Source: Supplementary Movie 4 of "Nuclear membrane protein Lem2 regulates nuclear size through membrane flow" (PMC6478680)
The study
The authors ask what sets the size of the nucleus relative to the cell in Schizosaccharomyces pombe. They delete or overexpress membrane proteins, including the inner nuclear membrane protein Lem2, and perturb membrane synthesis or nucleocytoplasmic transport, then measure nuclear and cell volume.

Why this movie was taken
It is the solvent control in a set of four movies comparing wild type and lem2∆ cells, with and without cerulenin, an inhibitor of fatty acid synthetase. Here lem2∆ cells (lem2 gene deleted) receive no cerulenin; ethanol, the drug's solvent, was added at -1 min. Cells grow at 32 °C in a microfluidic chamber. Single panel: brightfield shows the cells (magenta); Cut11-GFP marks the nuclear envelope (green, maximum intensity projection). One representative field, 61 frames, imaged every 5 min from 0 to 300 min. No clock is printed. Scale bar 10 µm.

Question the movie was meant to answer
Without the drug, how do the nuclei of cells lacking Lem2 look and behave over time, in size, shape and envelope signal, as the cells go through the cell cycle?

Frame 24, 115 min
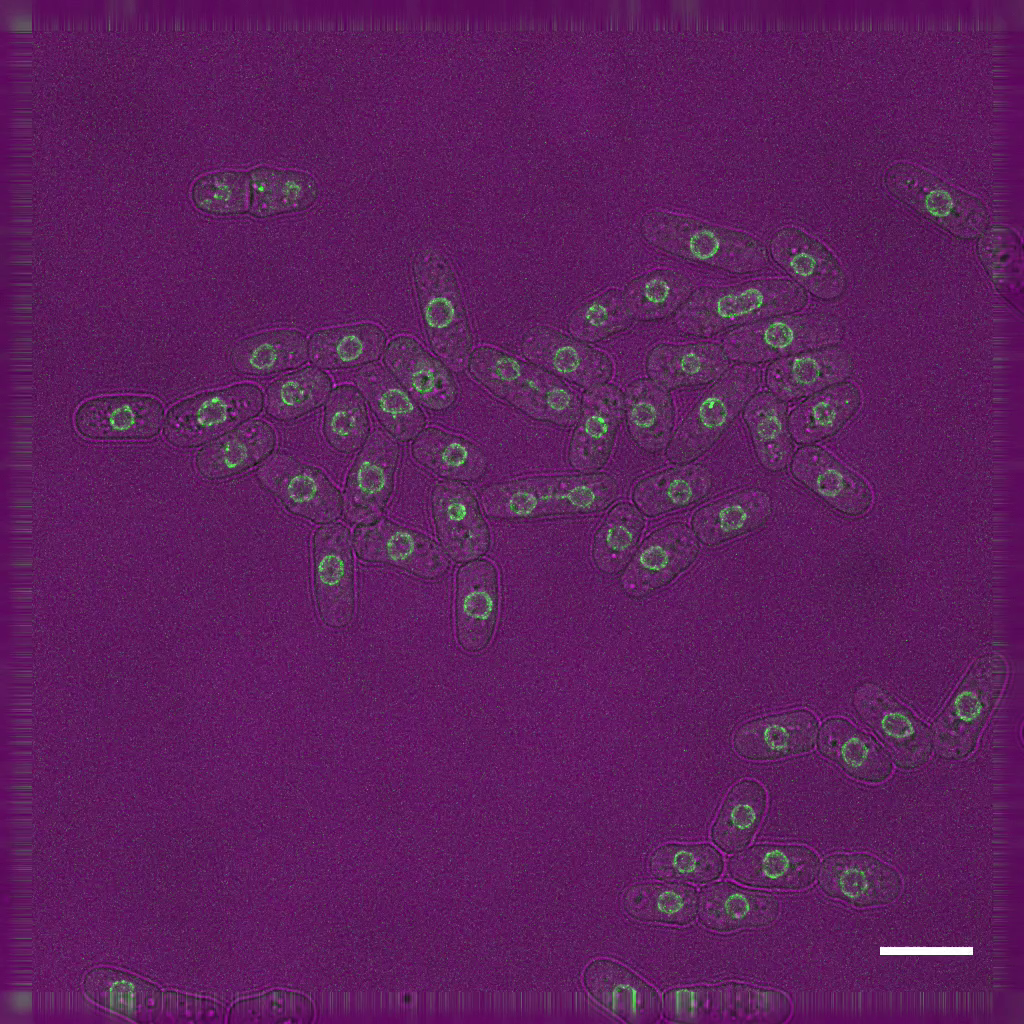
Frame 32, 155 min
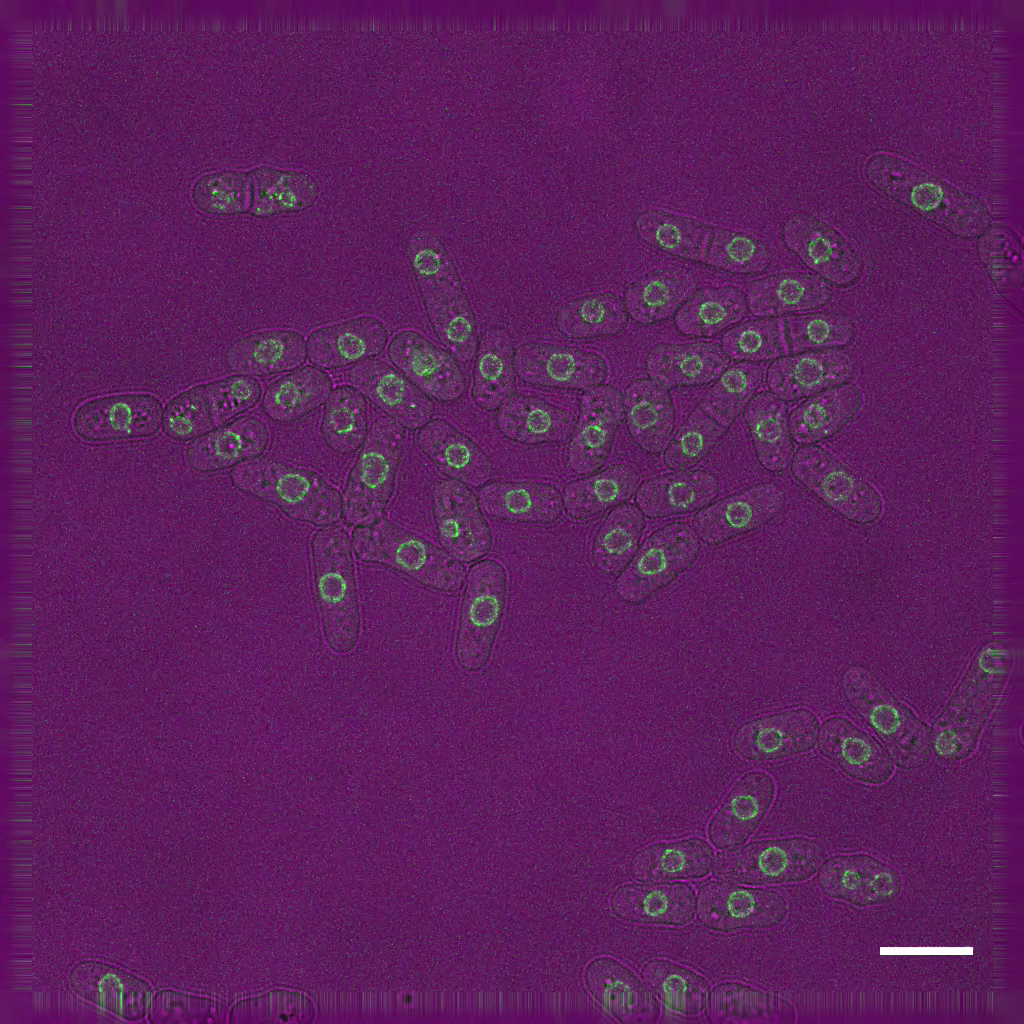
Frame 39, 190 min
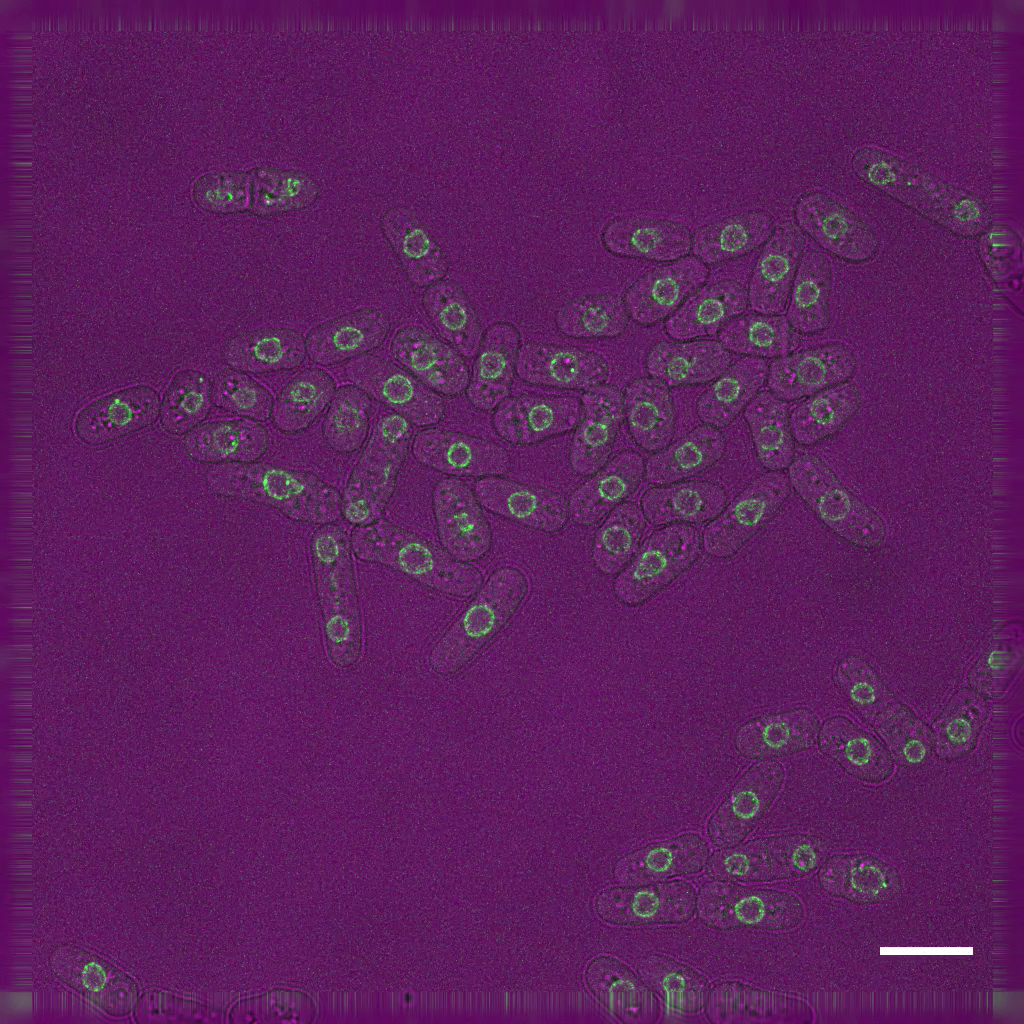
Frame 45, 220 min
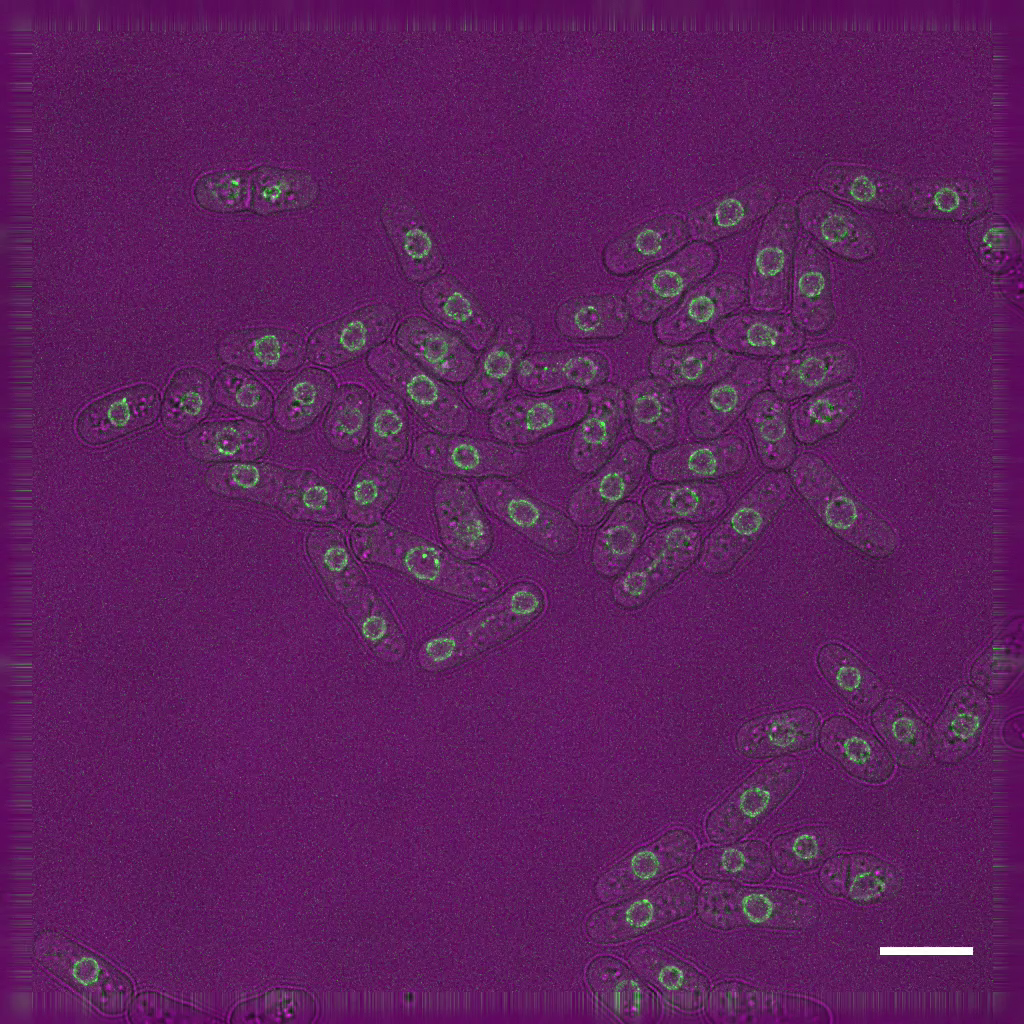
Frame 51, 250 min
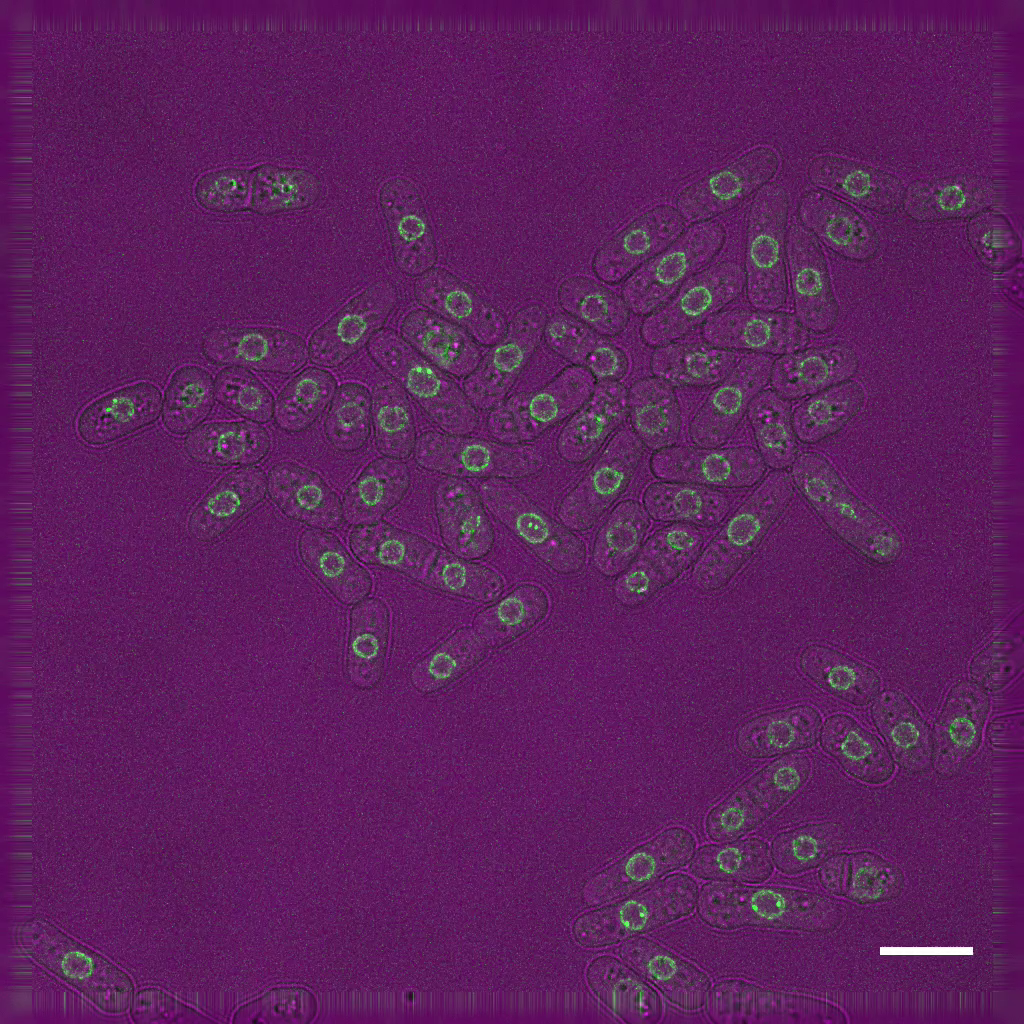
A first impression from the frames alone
Healthy lem2∆ lineages may cycle fast enough for wild-type growth, so the deficit may come from dropouts and long delays. Seen: the four daughters from the two divisions at about 115 min divide again at about 265, 280, 295 and 295-300 min, giving cycles of roughly 150-180 min. One sister pair is synchronous to within about 5 min. Simple arithmetic: a cycle near 165 min would give about 3.5-fold in 300 min, which equals the increase noted for the wild-type control, yet the field rises only about 2.2-fold. Other nuclei take far longer (about 265 min from a division at 30 min to the next at 295 min) or never divide. Inference: Lem2 loss may split the population into near-normal cyclers and failing cells, not slow every cell. A mean growth rate or mean nuclear size would hide that.

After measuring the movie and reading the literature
Yeast lacking Lem2: slower cycles, some stalled cells
In one film of fission yeast lacking the nuclear membrane protein Lem2, early-born cells that divided again took a median of 185 minutes (13 of 24) against 135 minutes in the wild-type film (49 of 59), and other cells did not divide at all during the film, so slowing and dropping out both appear to reduce growth.

The tests that would settle cause and generality, namely replicate fields, a chromosome marker and minimal medium, cannot be run on these movies. What follows describes one lem2∆ field and one wild-type field.

Cells lacking Lem2 grow poorly in rich medium. The first reader asked whether every cell is slower, or whether healthy lineages cycle nearly normally while others fail. The lineages it cited are real: two long cells have divided by frame 25, and their daughters divide again after about 145, 160, 180 and 180 min. So is the slow example, sisters taking 235 and 270 min.

The reading fails at its reference point. I tracked nuclei here and in the wild-type solvent control, Movie 2, corrected lem2∆ lineages by eye and repaired missed wild-type divisions. Early-born wild-type cells have a median cycle of 135 min (49 of 59 divided); early-born lem2∆ cells that divide have a median of 185 min (13 of 24). The '3.5-fold' match arose because the wild-type field loses cells at its edges; 135 min predicts 4.7-fold. Still, 5 of 20 lem2∆ cycles, including two of the reader's four, fall inside the wild-type 10th-90th percentile range.

The other half of the reading largely holds. Eleven of 24 early-born daughters had not divided after at least 215 min, although two were still growing. Eight of about 39 nuclei at frame 1 never divide in five hours; no such case was found among 56 wild-type tracks. Several look short, with dim or ragged envelopes, beside neighbours that cycle. Length was judged by eye. One mitosis visibly fails. Against permanent arrest, cell 24 appeared static for about two hours, then grew and divided near 250 min.

As an estimate, slowing explains about half of the growth deficit and dropouts the rest. Sisters are not independent, and the undivided fraction of 0.31 at 270 min rests on few cells. Movie 8 also mixes sick nuclei with normal divisions, but is too short to time cycles.

The source paper mentions slow growth only as published. The nearest report is reduced lem2∆ growth on rich plates at 32 °C. Chromosome loss confined to rich medium could explain stalling, untested here. A study that keeps lem2∆ in minimal medium reports no growth defect for the single mutant. What remains new is a modest single-cell breakdown of a known defect.

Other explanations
1. First reader's version, near-wild-type cyclers plus failures. For: non-dividers exist, and 5 of 20 cycles fall in the wild-type range. Against: the wild-type median is 135 min, not about 165, so its stated refuting condition is met. The 3.5-fold wild-type figure is a field count that loses cells at the edges. About 8% as written.
2. Uniform slowing with a very wide spread, no separate class. For: completed cycles run continuously from 145 to 270 min; cell 24 resumed after a long pause. Against: eight frame-1 cells stay undivided for 300 min, many short with abnormal envelopes. About 12%.
3. Local stress (light, chamber pressure, ethanol). Wild type under the same nominal conditions is healthy, but lem2∆ cells may be specially sensitive and one field per strain cannot exclude it. About 20% as a contributor.
4. Tracking artefact. Missed wild-type divisions were repaired, cycles under 95 min removed as false, and lem2∆ cycles checked by eye. About 3% for the shift.
5. The 300 min limit shortens the observed lem2∆ cycles, so the true gap should be larger.

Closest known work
Nearest: PMC5933923 (opened): lem2∆ shows about 5-fold reduced growth in plate dilutions on rich YE5S at 32 °C. Same temperature, rich medium, poor growth. Left as new: the single-cell breakdown into longer cycles and non-dividers; no such timing appears in the passages read.
PMC7464478 (review, opened): lem2∆ has a high rate of minichromosome loss only in rich medium (citing Tange 2016, not opened). A possible cause; no lineage data seen.
PMC7264229 (opened): reports no growth defect for single lem2∆, which speaks against a general slow-growth phenotype; its lem2∆ strains are kept and imaged in minimal medium, so conditions differ from this movie.
PMC6478680 (source, opened): cites lem2∆ slow growth only.

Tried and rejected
Raw automated cycle times were not used until missed and false divisions were corrected. Automatic division counts in Movie 8 were rejected because tracks broke in the crowded, dim field; frames were viewed instead. The 3.5-fold wild-type count was not used as a growth rate because cells leave the field. Cell 22's apparent nuclear area drop at frame 50 was rejected as a division after viewing. Movies 1, 3, 5 and 7 are cerulenin-treated and were not analysed.

